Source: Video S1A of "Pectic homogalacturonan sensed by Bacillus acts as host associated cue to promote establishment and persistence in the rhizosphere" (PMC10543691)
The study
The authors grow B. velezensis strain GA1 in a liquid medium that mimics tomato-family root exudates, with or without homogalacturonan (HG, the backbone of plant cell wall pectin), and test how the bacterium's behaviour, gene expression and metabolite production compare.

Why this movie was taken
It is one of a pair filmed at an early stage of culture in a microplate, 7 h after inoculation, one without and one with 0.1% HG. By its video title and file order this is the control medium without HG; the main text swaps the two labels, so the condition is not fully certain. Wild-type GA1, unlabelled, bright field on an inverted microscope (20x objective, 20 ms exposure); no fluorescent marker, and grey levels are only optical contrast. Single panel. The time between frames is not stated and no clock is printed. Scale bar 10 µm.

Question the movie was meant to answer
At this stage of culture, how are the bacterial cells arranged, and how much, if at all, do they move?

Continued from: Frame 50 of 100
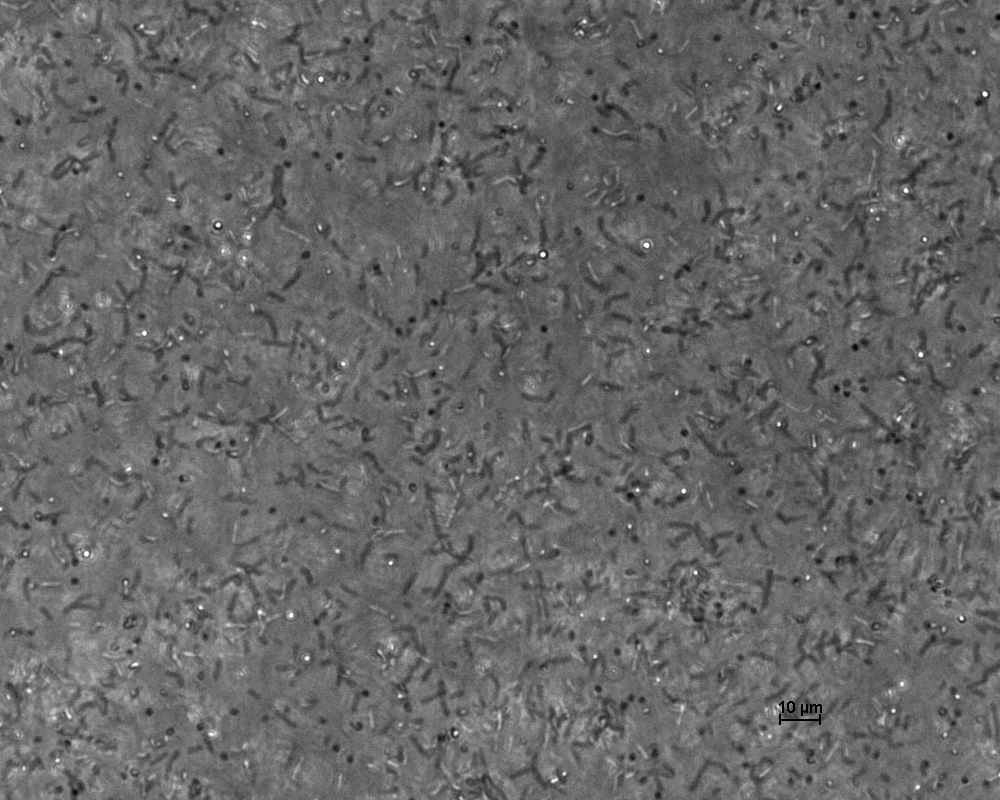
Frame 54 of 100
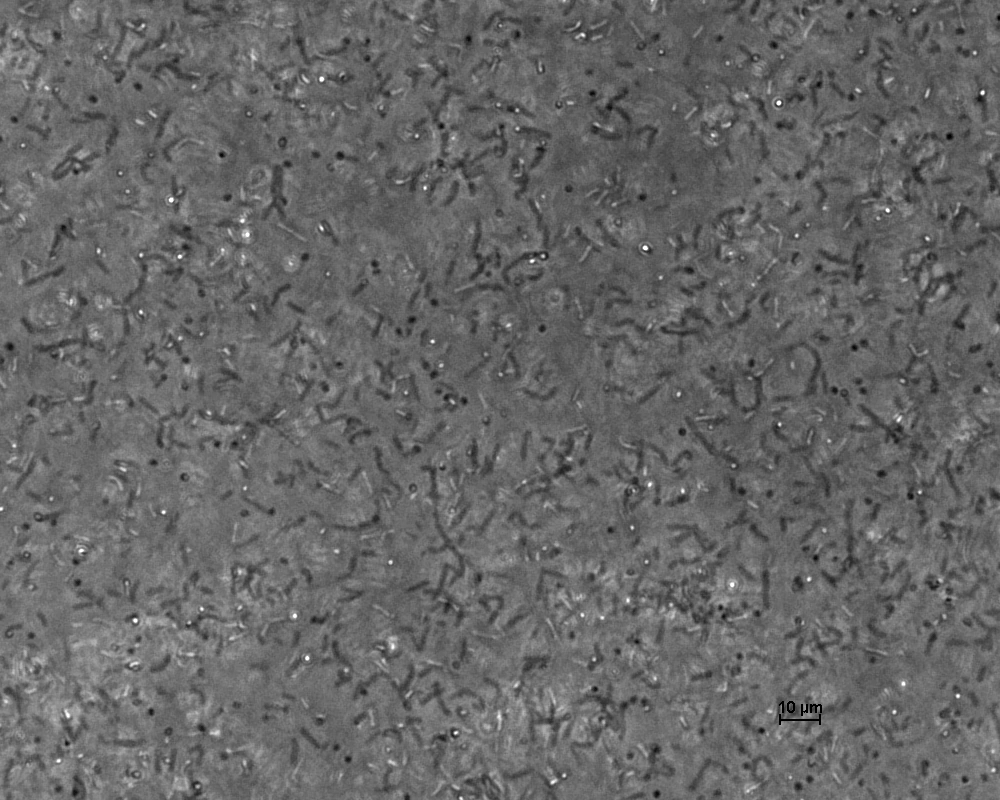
Swimming cells and flexing chains move among settled ones. Left of centre, the long chain is back in focus as a sinuous line of roughly 25 µm and keeps advancing, its upper end leading by another 5 µm or so. Other rods lie across its lower end and may add to the apparent length. In the lower left, a rod about 6 µm long runs nearly straight along its own axis for about 8 µm, close to 2 µm per frame, while round bodies beside it stay put, as expected of a swimmer.

Right of centre, a hooked chain narrows, then opens into a broad arch while its lower part stays near the same spot, as expected if that part is held and the rest can swing. Beside it, a few neighbouring pieces meet at their ends to make a U-shaped outline over the last two frames, probably separate rods or short chains touching. The settled straight chain below holds its long-kept place. The loose cluster flattens without clearly gaining cells, and the far-right chain holds.

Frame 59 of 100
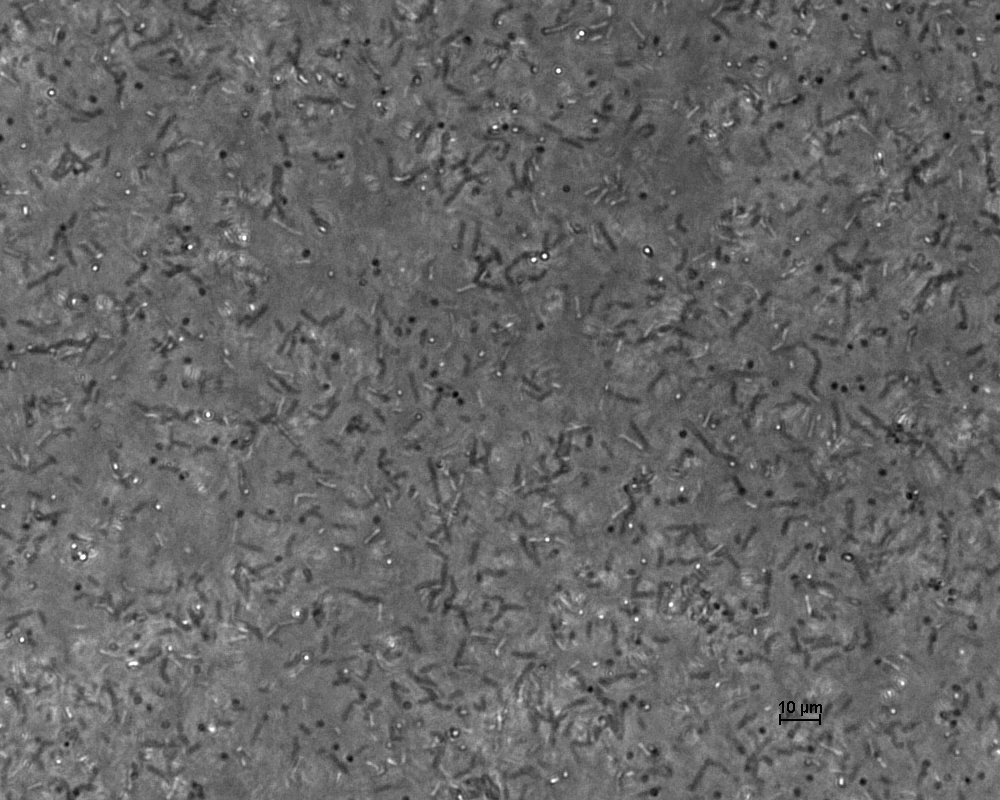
Unseparated chains behave as flexible, partly held strings, while a swimmer crosses the field below them. In the lower left, the rod already on a straight run continues for about 10 µm more along its own axis, passing between round bodies that do not move; so persistent a direction points to flagellar swimming.

Right of centre, the arched chain first curls towards a closed loop, then opens over the next frames into a hook and finally a shallow S, while its lower part remains near the same spot. This strengthens the case for attachment near that end. The U-shaped outline beside it opens at its base and separates into distinct rods that are still there at the end, so it was a brief meeting of cells. The straight chain below holds, with a short pale rod appearing off its lower end.

Left of centre, the long chain pauses: its upper end stays near one place, and a gap separates it from hooked rods below, which probably only overlapped it before. The loose cluster again loosens into pale rods and round bodies.

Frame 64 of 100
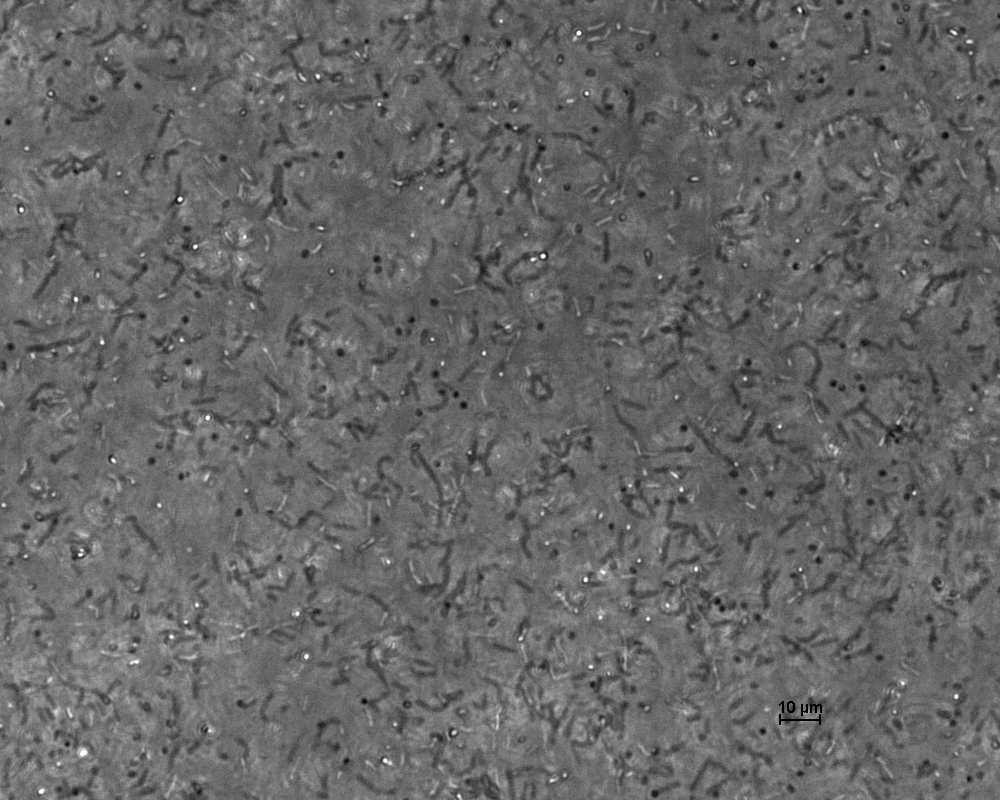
Held chains, a paused chain and swimming cells now share the field. Right of centre, the hooked chain whose free part was swinging barely changes shape or place, and may touch the bottom at several points. The straight chain below holds too, with the pale rod still at its lower end. In the upper part of the field, left of centre, a straight rod or pair about 8 µm long glides lengthwise for about 9 µm, keeping its heading past stationary pale rods, which again indicates swimming.

Left of centre, the paused long chain curls over at its leading tip, while the rods below it open into a cup. They bend independently, as expected of separate cells that had only overlapped.

Near the middle of the field, a few angled rods give way to a small ring about 5 µm across, which lasts for the final frames. A short chain may have curled end to end, or separate rods may be touching. Several rods also cross loosely on the right, and the loose cluster reshuffles without clear gain.

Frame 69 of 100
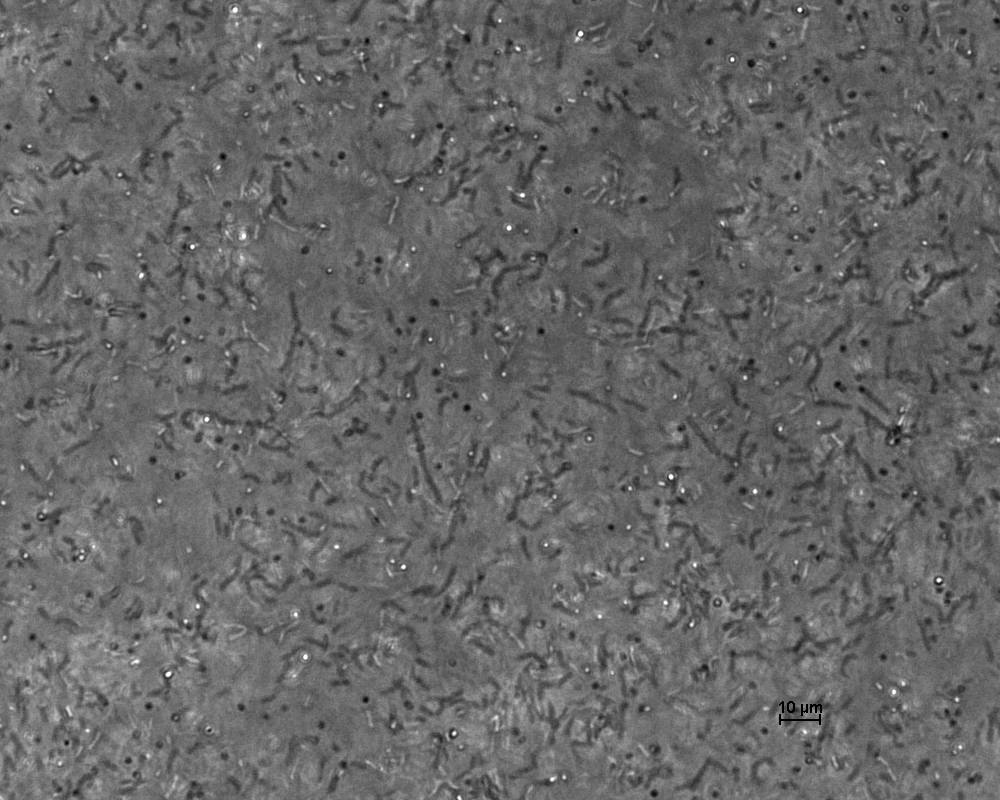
The long chain left of centre starts moving again. Its curled tip straightens and the whole chain then slides along its own length, about 10 µm in these five steps, with its lower end following and the thin filament beside it staying put. Sustained travel of a 20–25 µm chain while its neighbours show no shared drift is hard to explain by Brownian motion or flow, so flagella on the joined cells probably drive it. The cup-shaped rods it left below lose their arrangement.

The small ring near mid-field is no longer recognisable by mid-interval, so it was a passing curl or contact. Farther left, a rod about 10 µm long emerges in line with rods that stay in place, briefly looking like one slender chain of 20 µm.

Right of centre, the hooked and straight chains still hold, as does the thick body in the upper left with its pale neighbour, which supports prolonged surface contact for some cells. Most other free rods reshuffle at random, and no aggregate spreads.

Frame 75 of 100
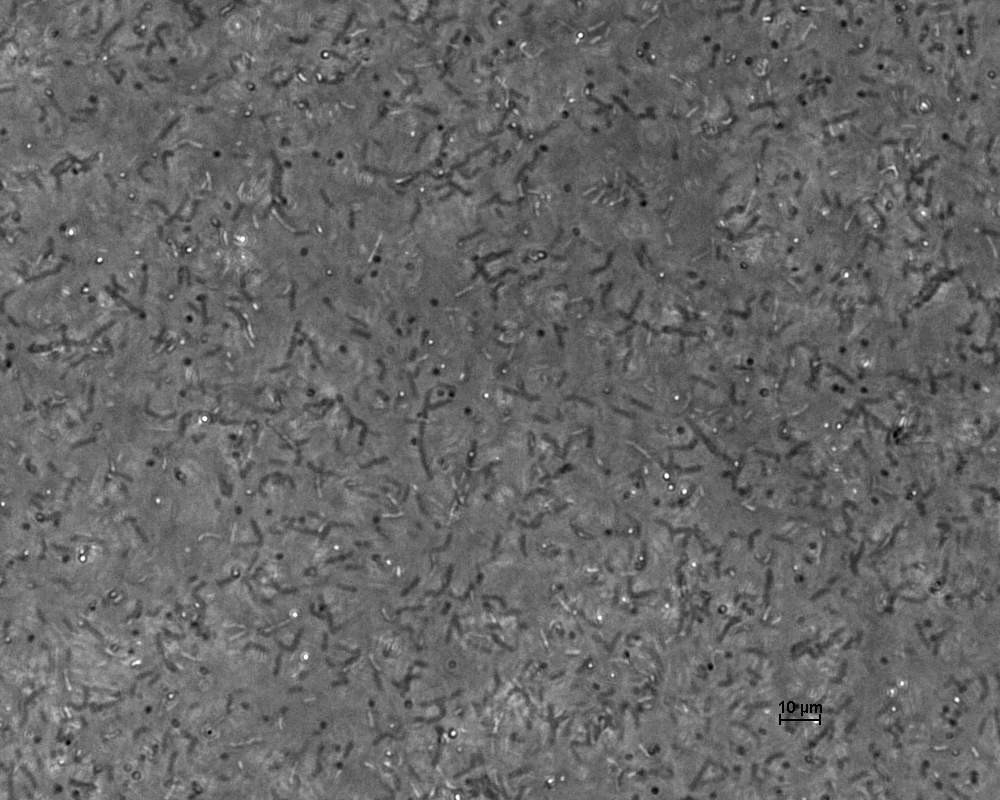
Swimming rods and chains move past surface-held cells that keep their places. On the right, a rod about 9 µm long slides some 9 µm along its axis, up past the chain that ends at the round bodies; where the two lie in line that chain looks longer, then shorter, but it does not move. Left of centre, the long chain bows slightly and advances another 8 µm lengthwise. Farther left, the slender rod that had emerged among fixed neighbours draws away from them along its axis, so the apparent 20 µm chain separates.

Right of centre, the hooked chain tightens into a smaller arch around the third frame and still keeps its site, so it flexes without detaching. The straight chain below it holds. Above the far-right round bodies, a branched group loses its side arms and leaves a settled chain about 10–12 µm long in its former place, so the branches were neighbours in contact. The thick body in the upper left keeps its place, and no aggregate spreads.

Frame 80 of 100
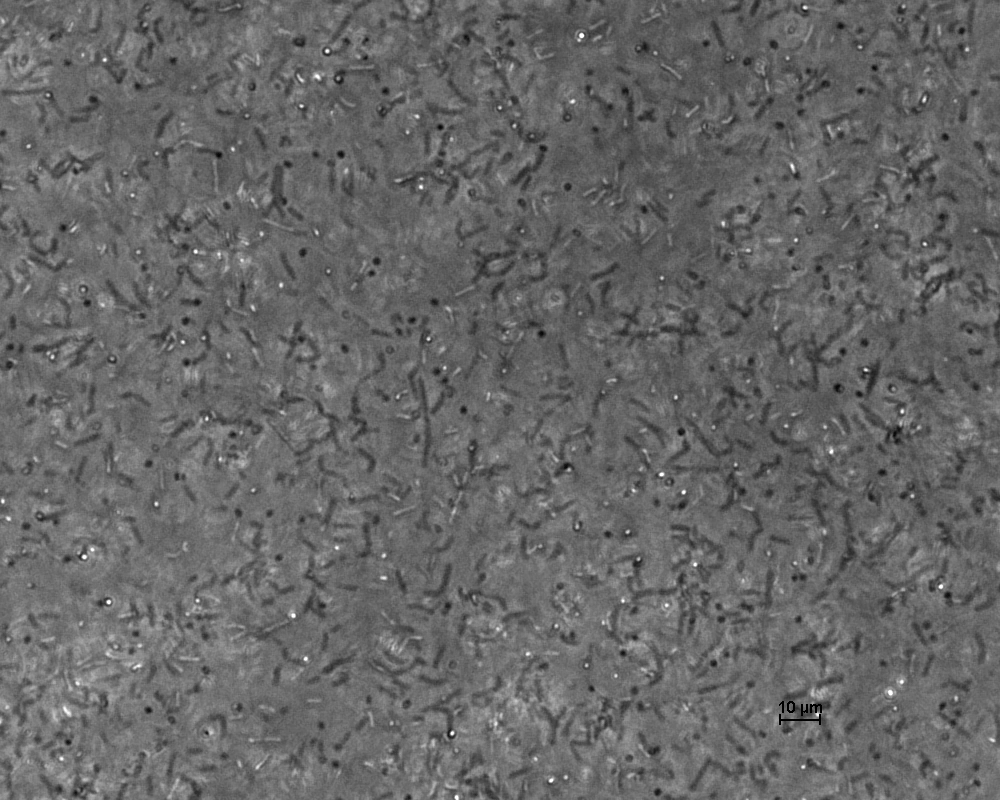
Several cells travel steadily while settled cells stay put. Farther left in the upper half, the slender rod that drew away from its fixed neighbours keeps moving along its axis, and left of centre the long chain straightens by about the third frame and gains a few more micrometres, leading with the same end. Constant heading and unmoved neighbours favour swimming in both. In the sparse area in the lower left, a pale rod or short pair drifts about 7 µm over the five steps in roughly one direction; being out of focus and changing shape, it could be swimming slowly or diffusing.

On the right, the settled chain of about 10–12 µm keeps its place while rods beside it give a more open, looped outline. Above the centre, the rods that had lain side by side open into a looped outline, still in contact. The thick body in the upper left, the thin filament and the far-right round bodies hold. The loose cluster reshapes without clear gain, and no aggregate spreads.

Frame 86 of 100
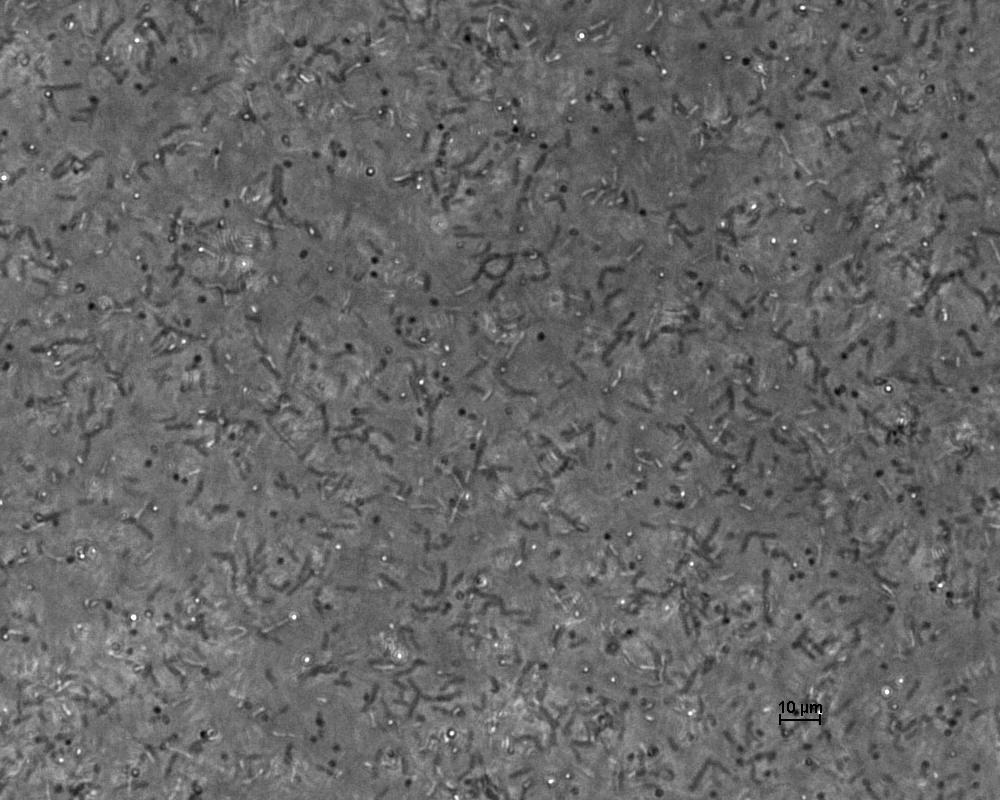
Swimming continues, and a small group of settled rods changes its form without leaving. Above the centre, the rods that once lay side by side now meet end to end in a closed ring about 7 µm across. A lasting ring shows that some contacts rearrange and persist, though it is too small to count as growing biofilm. Farther left, a slender rod runs lengthwise for about 8 µm.

On the right, the settled chain stays in place while a second chain to its right comes to touch it, so the two together look like a broad arch; this is contact between neighbours, and does not show one chain unfolding. Below and to its left, a branched group gives way to one sinuous chain of about 15 µm. Left of centre, the long chain meets another rod and looks forked, but still edges forward, so overlap explains the change better than breakage.

The thick body in the upper left, looped pair and far-right round bodies hold. Cell separation remains incomplete, and no aggregate spreads.

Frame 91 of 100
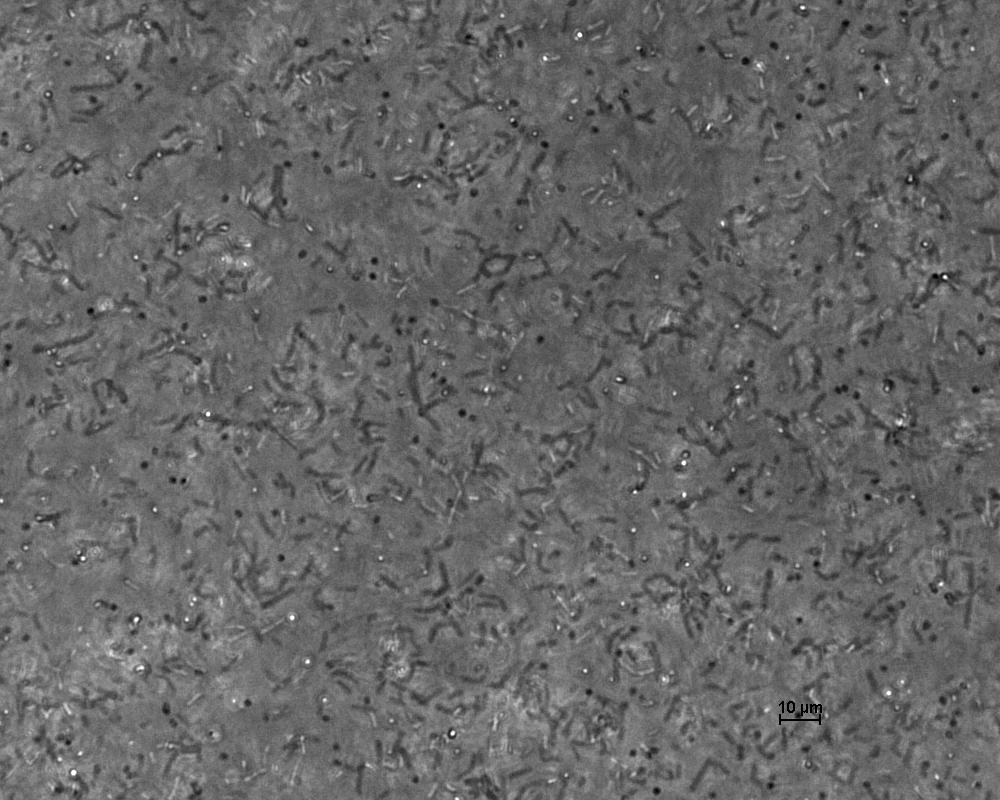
The long chain left of centre leaves the rod it had overlapped and keeps going. A nearly straight length of about 25 µm is in focus by the second or third frame, its leading end about 5 µm farther on, with another rod forming a hook at its lower end. The chain therefore stayed whole; its forked look came from contact. In the upper right, a rod about 7 µm long also travels some 6 µm over three frames, changing heading as it goes, as a swimming cell can.

On the right, the arm that completed the broad arch moves off or out of focus, leaving the settled chain with a round cell against it. The sinuous chain below and to its left no longer looks continuous: an angled piece and a faint curved one lie near its site, so it may have bent out of focus, or have been two overlapping chains.

The ring above the centre, the thick body in the upper left, the looped pair and the far-right round bodies hold. Most free rods only jostle, and no aggregate spreads.

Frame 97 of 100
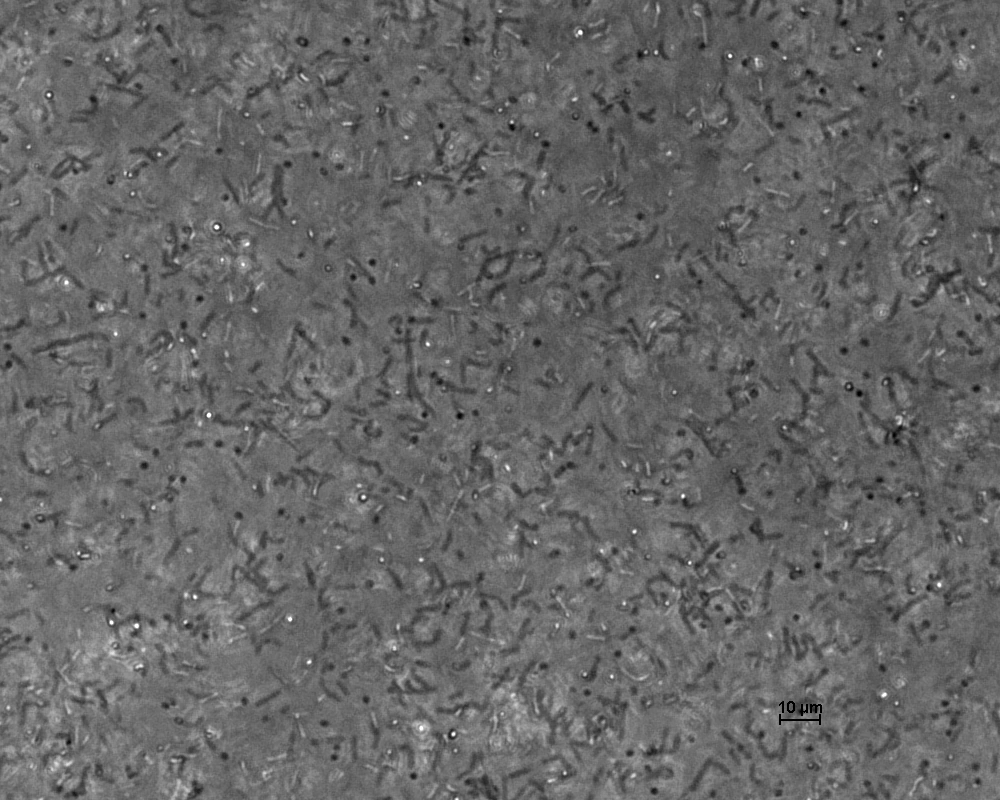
The culture remains a mix of swimmers, jostling rods and chains, and a surface fraction that stays put. Above and right of the ring, towards the middle of the field, a straight rod about 8 µm long moves lengthwise some 6 µm from frame 92 on, past a round body that does not move. Left of centre, the long chain loses its hooked end, stays nearly straight and gains another 4–5 µm in the same direction as before.

On the right, the settled chain becomes the centre of a branched outline as other rods cross it; the chain itself does not shift, so the branches are neighbours arriving and leaving. In the lower left, rods or a chain in an open V curl into a loop, which then opens into separate-looking pieces, another passing contact. On the right, a straight chain of about 17 µm comes into view in the last three frames, by moving or tilting into focus.

The ring above the centre, the thick body in the upper left, looped pair and far-right round bodies hold, and no aggregate spreads.

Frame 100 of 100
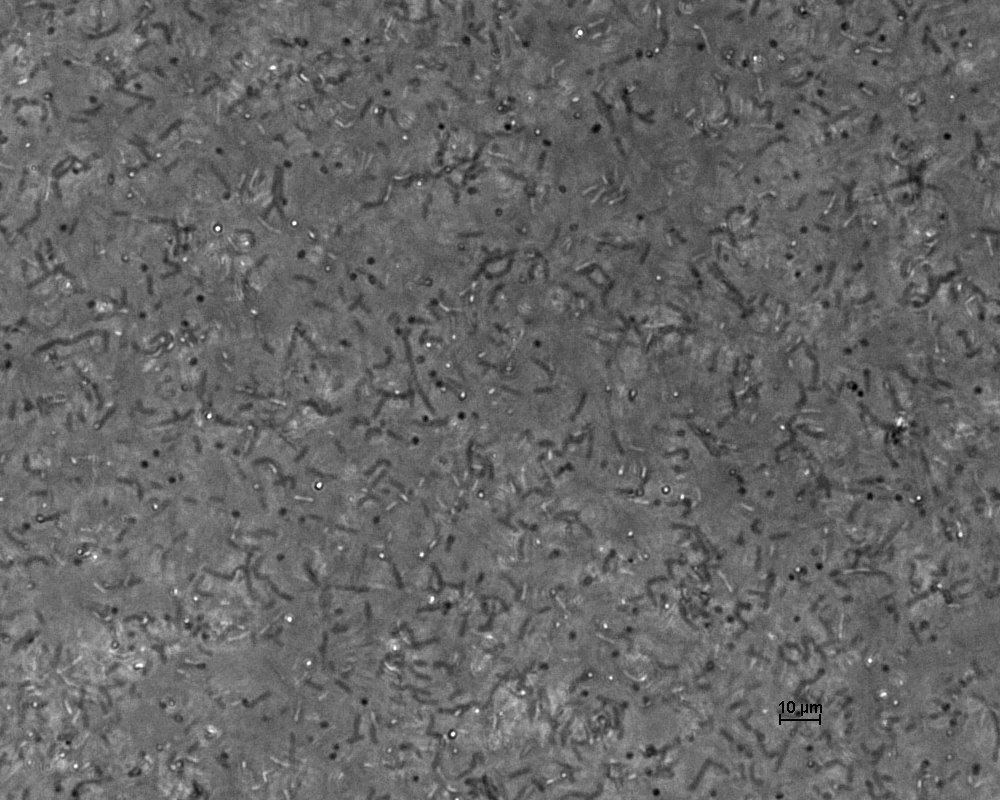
The population ends as it began, a dispersed mix of free rods, short pairs and flexible chains over a weakly held surface fraction, with a minority of cells swimming. Left of centre, the long chain tilts and bows slightly but stays in one piece and advances about 3 µm more. It has travelled lengthwise by nearly 50 µm since frame 43, with a pause around frames 55–63, while its neighbours showed no net drift. Above and left of centre, a tangle of rods resolves by the third frame into a sinuous line of about 30 µm, either one long chain or several lying end to end.

The thick body in the upper left, looped pair, thin filament and far-right round bodies hold to the end, so a few contacts last throughout, and the ring above the centre persists. Across the movie, separation is incomplete in part of the population and most contacts form and dissolve without building an aggregate. Most cells move only by short random steps, but a minority of rods and some chains make straight lengthwise runs, best explained by flagellar swimming.

